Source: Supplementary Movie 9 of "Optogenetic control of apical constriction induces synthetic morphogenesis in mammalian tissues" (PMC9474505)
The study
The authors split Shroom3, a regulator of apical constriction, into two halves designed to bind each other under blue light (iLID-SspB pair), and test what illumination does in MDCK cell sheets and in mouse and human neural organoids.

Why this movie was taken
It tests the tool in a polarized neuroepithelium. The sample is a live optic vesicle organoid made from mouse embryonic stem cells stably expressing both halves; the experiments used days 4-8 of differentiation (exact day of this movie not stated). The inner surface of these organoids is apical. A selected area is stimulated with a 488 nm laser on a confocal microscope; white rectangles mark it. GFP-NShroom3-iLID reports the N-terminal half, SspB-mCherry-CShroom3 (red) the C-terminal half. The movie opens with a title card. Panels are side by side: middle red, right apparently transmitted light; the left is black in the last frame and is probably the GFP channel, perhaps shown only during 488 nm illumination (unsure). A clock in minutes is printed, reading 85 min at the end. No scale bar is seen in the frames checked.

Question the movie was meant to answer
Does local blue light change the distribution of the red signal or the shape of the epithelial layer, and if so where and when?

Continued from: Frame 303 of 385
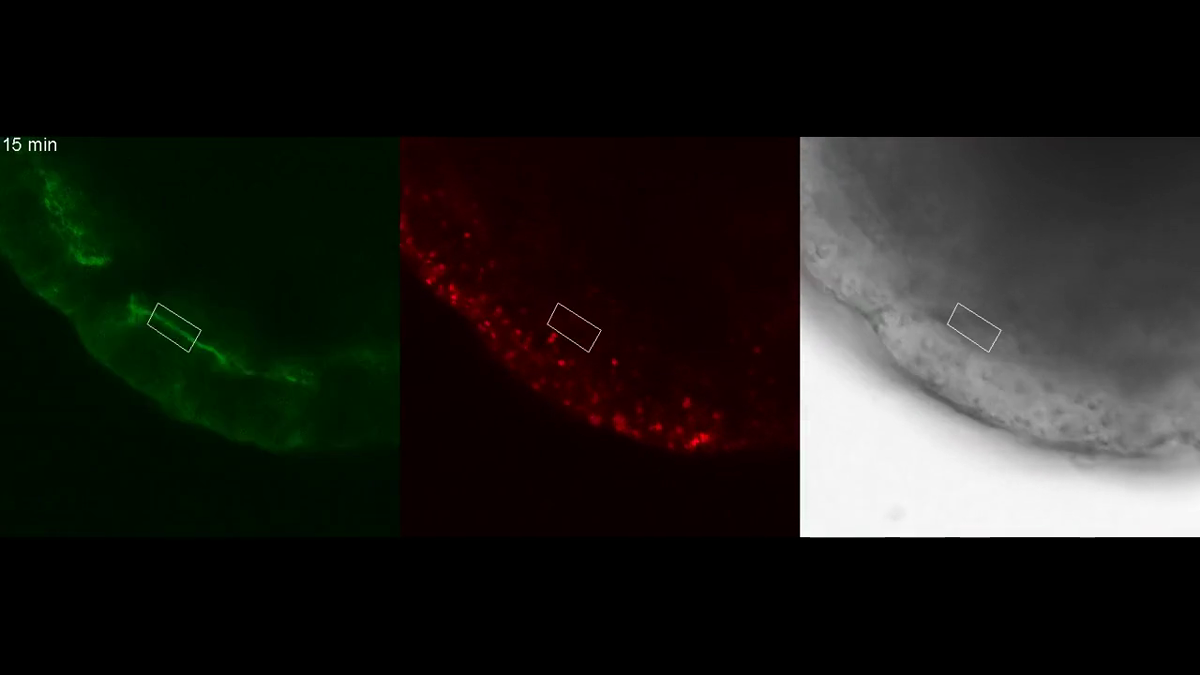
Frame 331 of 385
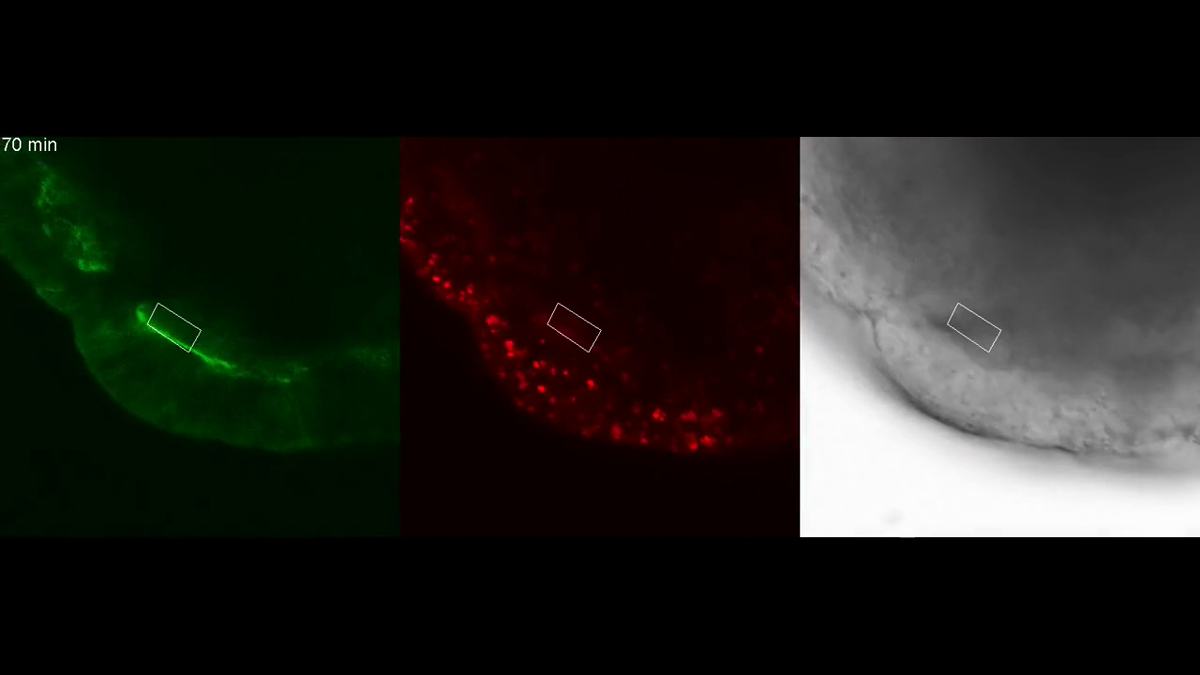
The neuroepithelium repeats its light response here, so this is the same trial, but the order of events is clearer. Between 15 and 20 min the sheet first moves outward nearly as a whole: the apical line, puncta at all depths and the basal surface shift together, while the layer thickens by only about 2%. It then thickens, to about 11% by 30 min and 14% by 40 min, and the bulge afterwards creeps slowly to 70 min. Puncta across the notch and farther along the layer barely move between 15 and 20 min, so this is local deformation, not drift. Probably narrowed apices increase the sheet's curvature first, and cells lengthen as tension continues.

CShroom3-mCherry joins the apex over the same first five minutes. Its line lies on the GFP-NShroom3 line inside the rectangle and continues past the end away from the notch, with only a weak gain farther along, so recruitment is regional rather than confined to the target.

GFP-NShroom3 brightens along this apex. The line's hooked end near the fold draws in by about a fifth of the rectangle's length, mostly by 20 min, as expected if apices shorten, although tilting of the sheet could contribute.

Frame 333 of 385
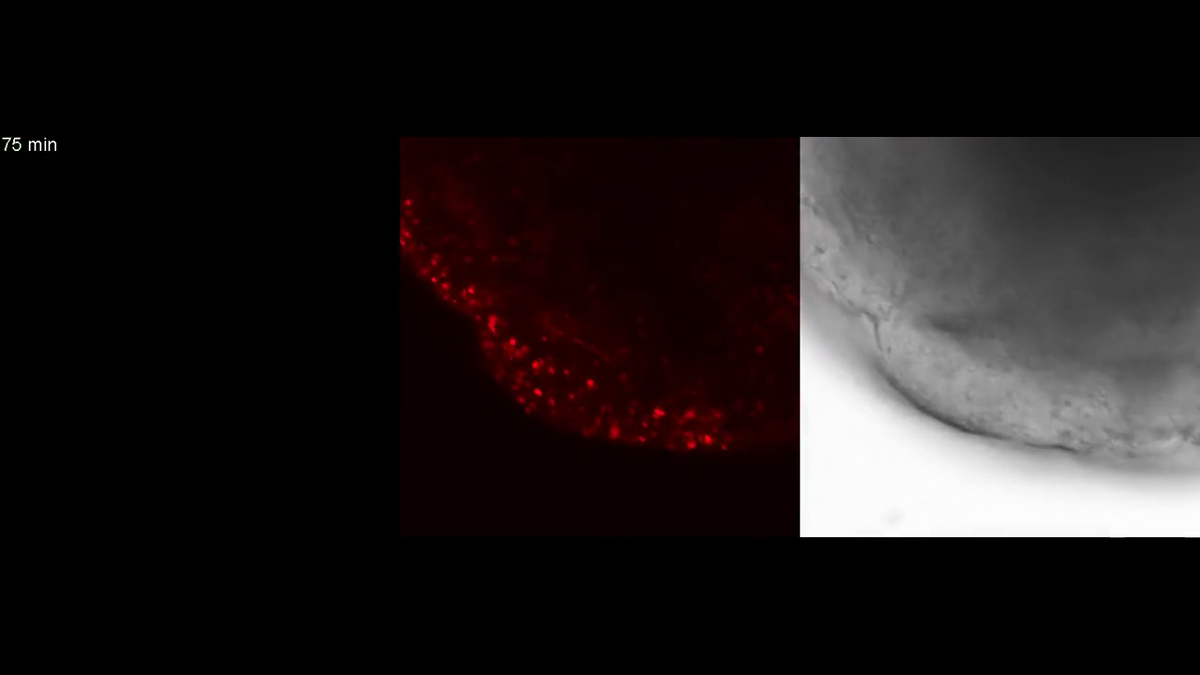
The neuroepithelium again passes from light into darkness, in the same trial, and holds its thickened shape at 75 min. The basal bulge and notch match 70 min, and CShroom3-mCherry still lies along the stimulated apex at the strength it had under light. Both the paired halves and the shape therefore look as they did during stimulation, which suggests the light stopped shortly before this frame. No lag between release and relaxation can be read from this step alone.

The mCherry line runs past the rectangle's end away from the fold. That stretch was already visible there during illumination, from about 20 min, so it is neither a late appearance nor an effect of the outline. Scattered blue light, the blue light used to image GFP, or spread of opened iLID within cells could each recruit protein outside the target.

Many bright puncta keep their places as the light ends, which again separates them from the recruited pool.

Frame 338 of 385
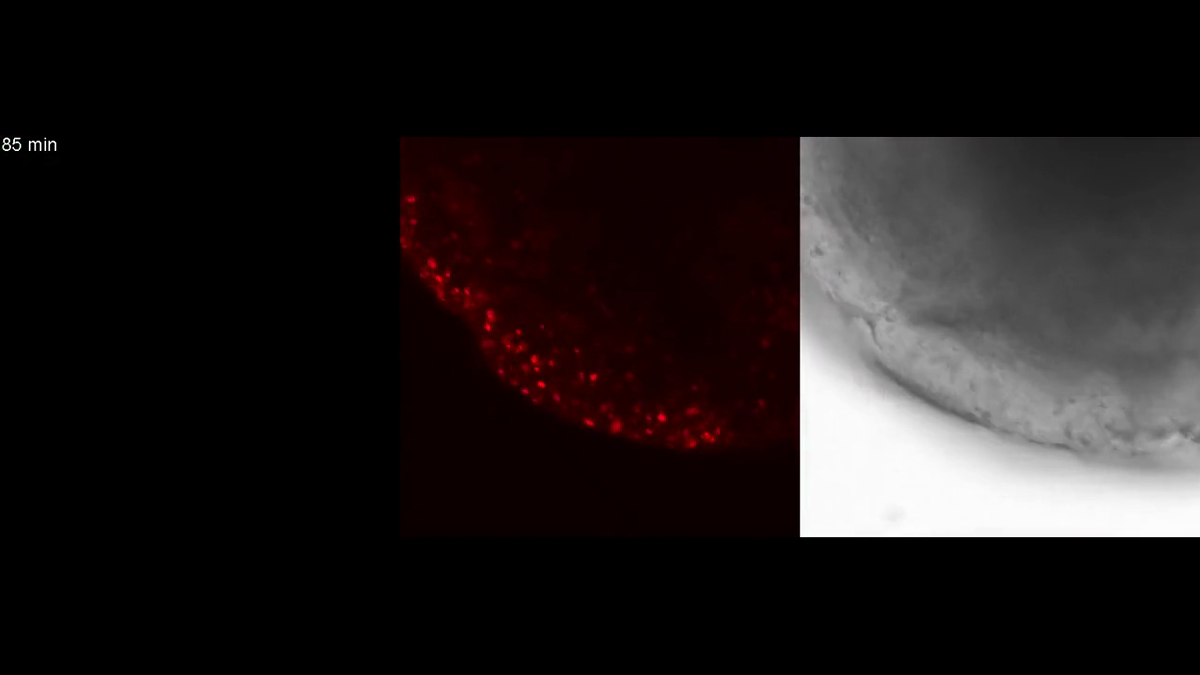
The neuroepithelium relaxes in the dark again; this is the same trial replayed, not a repeat. The basal bulge draws back toward the lumen by 80 min and about as much again by 85 min, with no plateau, while the basal edge farther along moves less.

CShroom3-mCherry's apical line is lost by 80 min, when only a quarter to a third of the bulge has gone. That order fits quick release of the ROCK-recruiting half, then slower loss of myosin activity and shape recovery. In fibroblasts, contractility likewise falls back once local RhoA activation stops, and stress fibres recoil elastically (PMC5477492); here the stretched sheet and its neighbours may supply such a restoring force.

CShroom3-mCherry puncta that can be followed through the bulge all shift lumenward by similar amounts, near the apex and near the basal edge alike. Much of the recovery is therefore the sheet unbending as a whole, with cell shortening a smaller and less certain part. A change of focal plane could still mimic some of this. The notch persists, consistent with a fold that preceded stimulation.

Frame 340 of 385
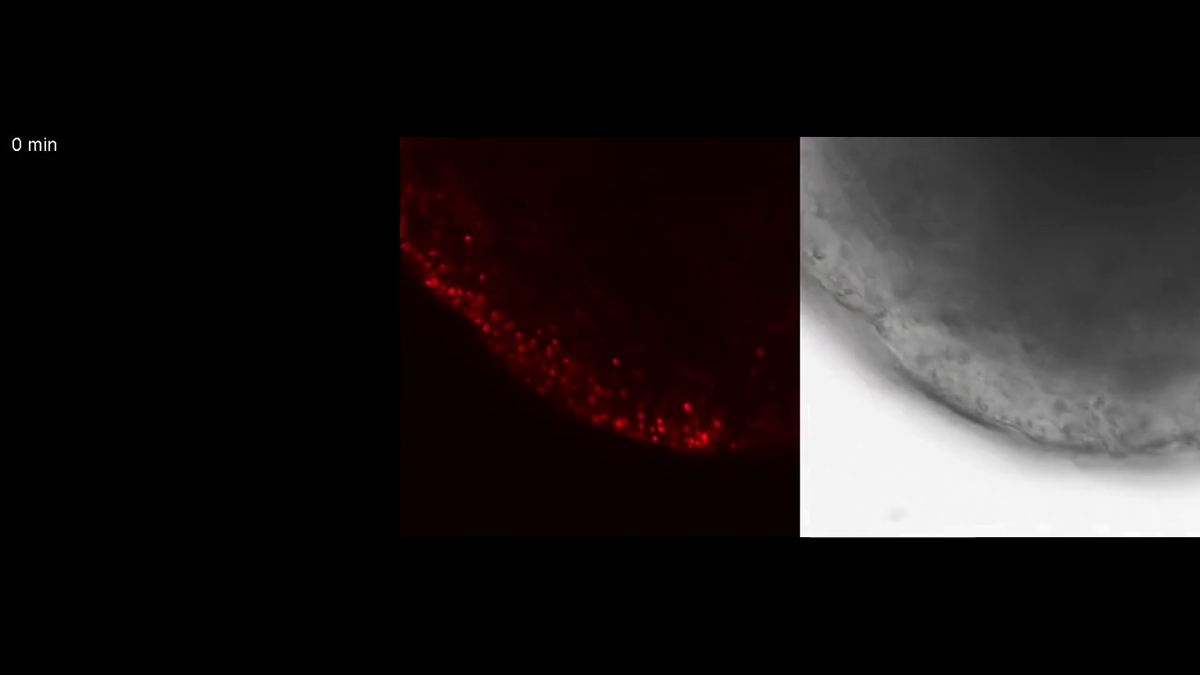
The neuroepithelium did not change suddenly here: the clock resets from 85 to 0 min, so a third pass of the same trial begins, and the comparison again shows incomplete recovery. The notch stays in nearly the same place, but at 85 min it remains a cleft, and the basal surface lies outside its starting contour from beside the notch to beneath the stimulated cells. The difference fades farther along, where the two contours nearly match, so what remains covers the fold and the stimulated stretch rather than the fold alone.

CShroom3-mCherry puncta are larger and brighter at 85 min on the stimulated side. Across the notch, puncta were already large at the start and show no steady trend. That favours a change in the tissue near the stimulated cells, such as fusion or clustering of vesicles, over a uniform tissue-wide process, although part of it had begun before light and a focal shift could contribute. Average mCherry signal is not lower, so bleaching of the diffuse pool is unlikely to be the cause.

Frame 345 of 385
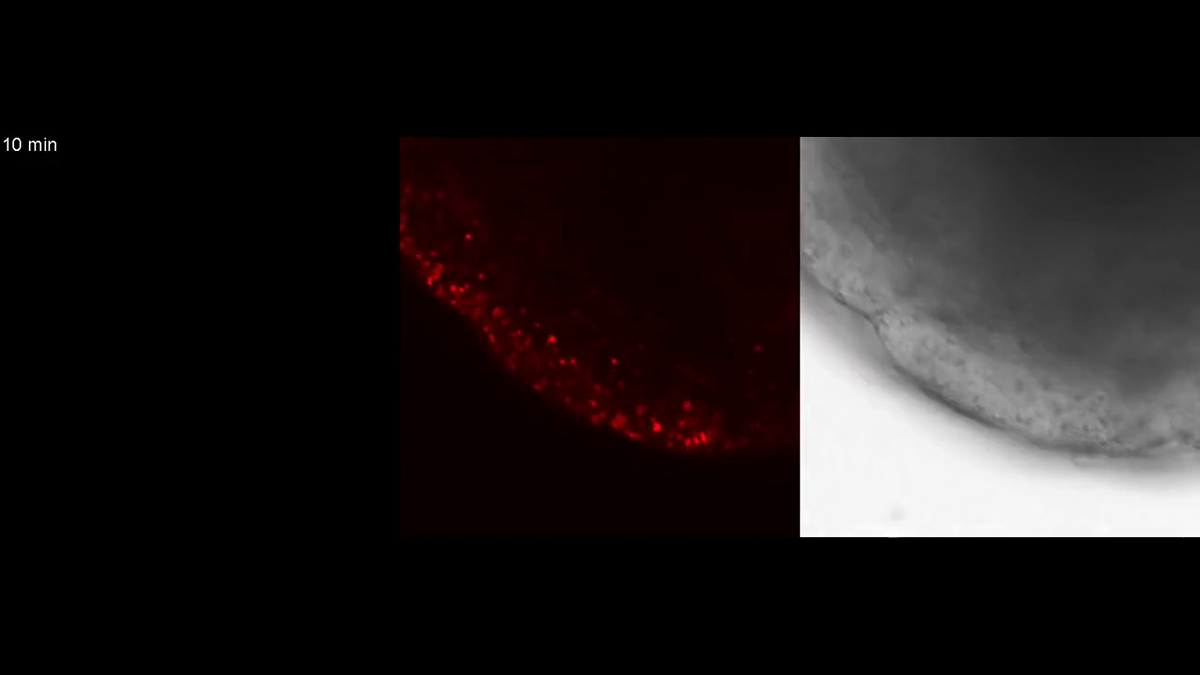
The neuroepithelium goes through its dark interval for a third time; this is the same recording, so it adds no new trial. The fold again remodels before any visible stimulation: the notch stays in place but becomes a sharper cleft, and the basal surface beside it rounds outward, progressively through 5 and 10 min. The rounding is confined to the tissue close to the notch; the basal surface beneath the cells to be stimulated hardly moves. Spontaneous tension at the fold could do this, as could the organoid settling after imaging began. Fine tissue texture changes across the band, so a focal shift remains possible.

CShroom3-mCherry forms no apical line, so this early rounding occurs without visible recruitment of the ROCK-recruiting half. A few isolated puncta hold their positions, which argues against sideways drift of the whole organoid, while others brighten or regroup, probably as vesicles or aggregates move.

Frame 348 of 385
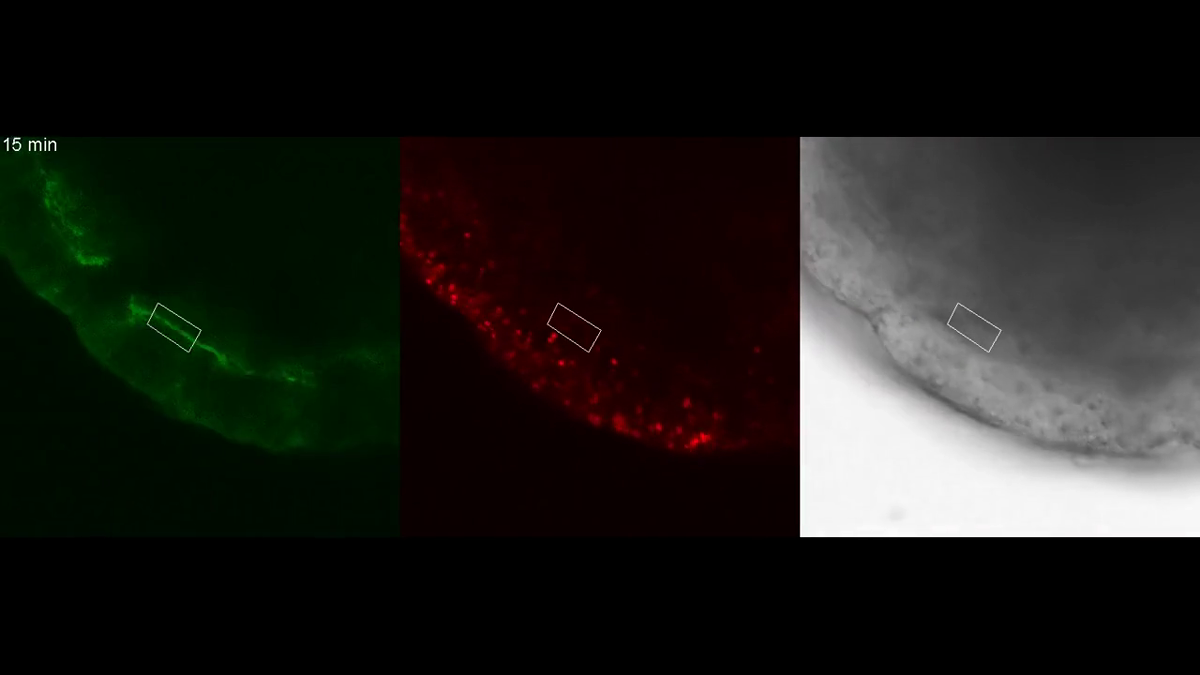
The neuroepithelium reaches its first visible stimulation for the third time in the same recording, with the layer's shape still almost unchanged beneath the rectangle. Close to the notch the basal surface is still rounding slowly, so that drift has not stopped when light arrives. Beneath the rectangle, however, the surface has moved by only about 2–3% of the layer's thickness in the whole dark interval, whereas in the earlier passes it moved at least twice as far within the next five minutes. A change of pace and of place at light onset is hard to explain as a continuation of the fold's own remodelling, which strengthens the case for light-driven contraction.

GFP-NShroom3 is no brighter on the apical line inside the rectangle than just beyond its ends. Its later brightening there thus starts from no local enrichment, as expected if actin and bound NShroom3 concentrate only as the apices contract.

CShroom3-mCherry shows no clear apical line yet, although GFP is brightly excited on the same line. This frame therefore shows that GFP bleed-through adds little to the mCherry image. Binding may have begun below detection, since the exact start of illumination is not shown.

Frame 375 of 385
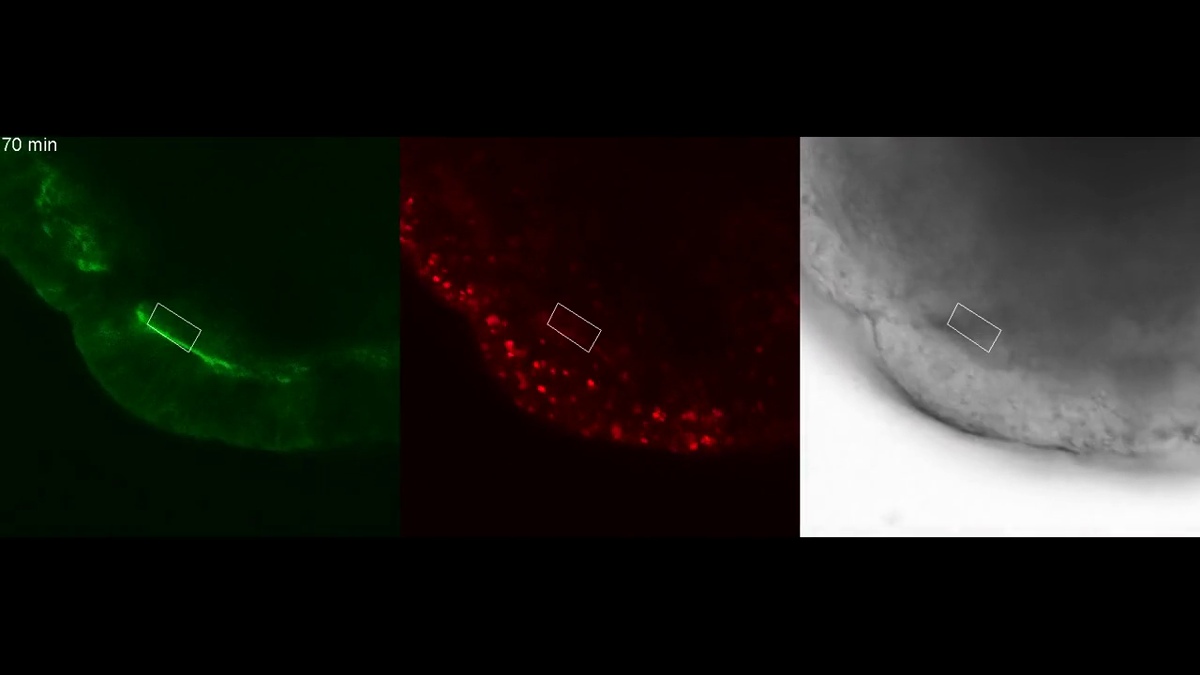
The neuroepithelium bends and thickens under blue light as in the earlier passes; this is the same trial, so it adds detail, not replication. About half of the basal excursion is made by 25 min and about 70% by 30 min; a slow outward creep then continues to 70 min, so the plateau is not complete. GFP-NShroom3 along the stimulated apex is already brighter at 20 min. It gains most by 30 min, just past the rectangle as well as inside it, with a smaller later rise inside. Across the notch the GFP meshwork does not brighten, which argues against a field-wide change in imaging and for local concentration of actin-bound NShroom3.

CShroom3-mCherry follows the same early course: its line appears by 20 min and is near its maximum by 30–45 min, then stays roughly level, fading slightly where it runs past the rectangle. Binding sites may be saturating, or the available mobile protein may be used up.

The meshwork across the notch spreads over a wider area by 70 min although that basal surface does not bulge. Pulling from the contracting neighbours could tilt these apices into view, but a focal shift could do the same.

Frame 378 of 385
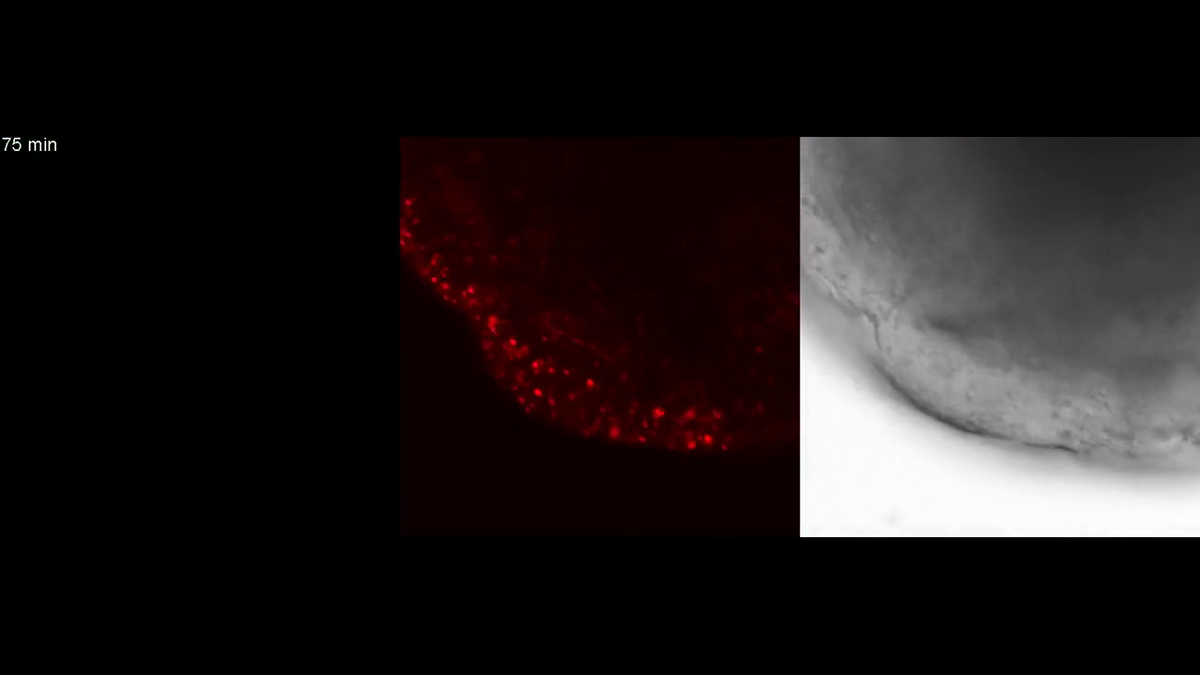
The neuroepithelium keeps its thickened shape at the first frame without blue light, for the third time in the same trial. The bulge and notch barely differ between 70 and 75 min, and neither does the recruitment that should drive them.

CShroom3-mCherry's line runs obliquely along the stretch of apex that GFP-NShroom3 marked at 70 min, at the same position and slope and with about the same brightness as under light. That supports halves still paired, rather than a chance row of puncta, and suggests that stimulation ended only shortly before. The line does not extend clearly over the whole lumen-facing surface, so recruitment is strongest in and just beside the stimulated cells.

A faint mCherry haze also lies near the apical meshwork across the notch. It was largely present before light and has risen only a little, so it is probably mostly cytosolic or out-of-focus protein, though weak recruitment by the blue light used to image GFP cannot be excluded. Fine tissue texture changes, so a small focal shift is possible. Most bright puncta stay put or move only slightly.

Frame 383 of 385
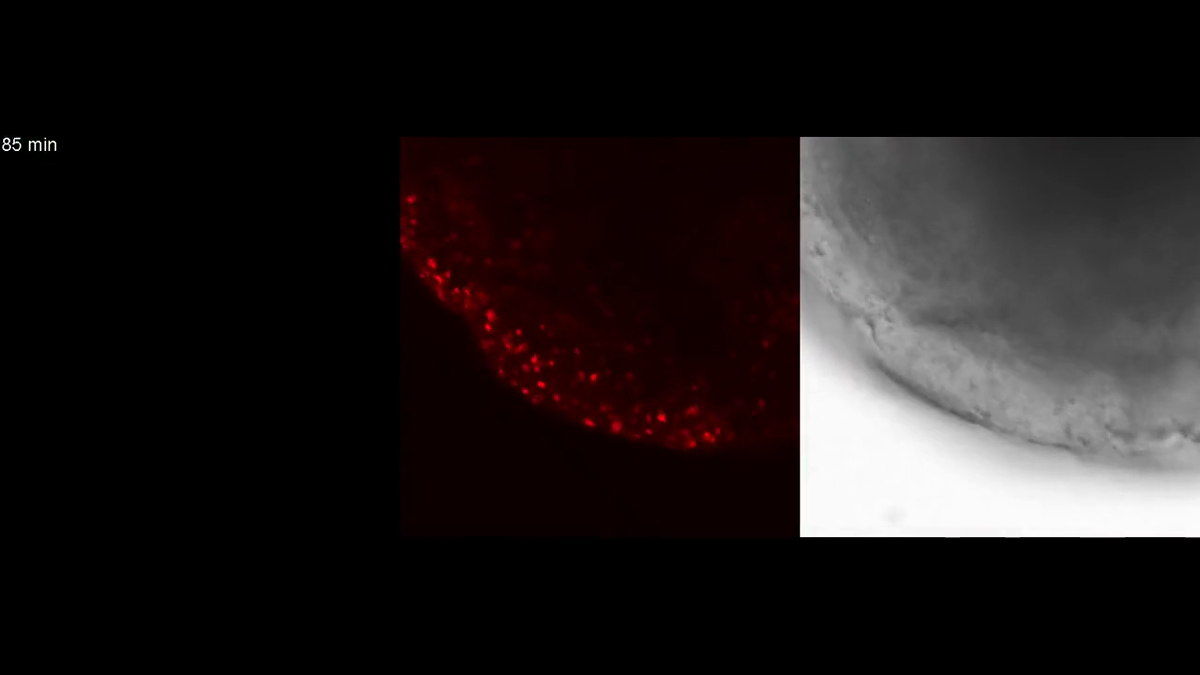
The neuroepithelium relaxes in the dark for the third time in the same recording. The bulge retreats in both steps, by similar amounts, so recovery is still under way when imaging ends: about half to two-thirds of the light-induced excursion has gone by 85 min. The remaining cleft and slight bulge therefore need not be permanent. The lumen-facing boundary under the stimulated site and puncta at every depth also move back toward the lumen, so the sheet mainly unbends, with thinning a smaller part. Puncta across the notch do not follow that inward shift.

CShroom3-mCherry's apical line is gone by 80 min, before most of the flattening. Probably the ROCK-recruiting half detaches first, then myosin activity declines and stretched neighbours and cell elasticity restore shape. The meshwork haze across the notch does not fall with it, so that haze was not clearly light-held protein.

Overall, blue light coincides with faint but clear apical recruitment, outward bending and modest thickening, all regional and largely or partly reversible. This is one recording, and the softer basal edge means a focal shift may exaggerate the recovery.

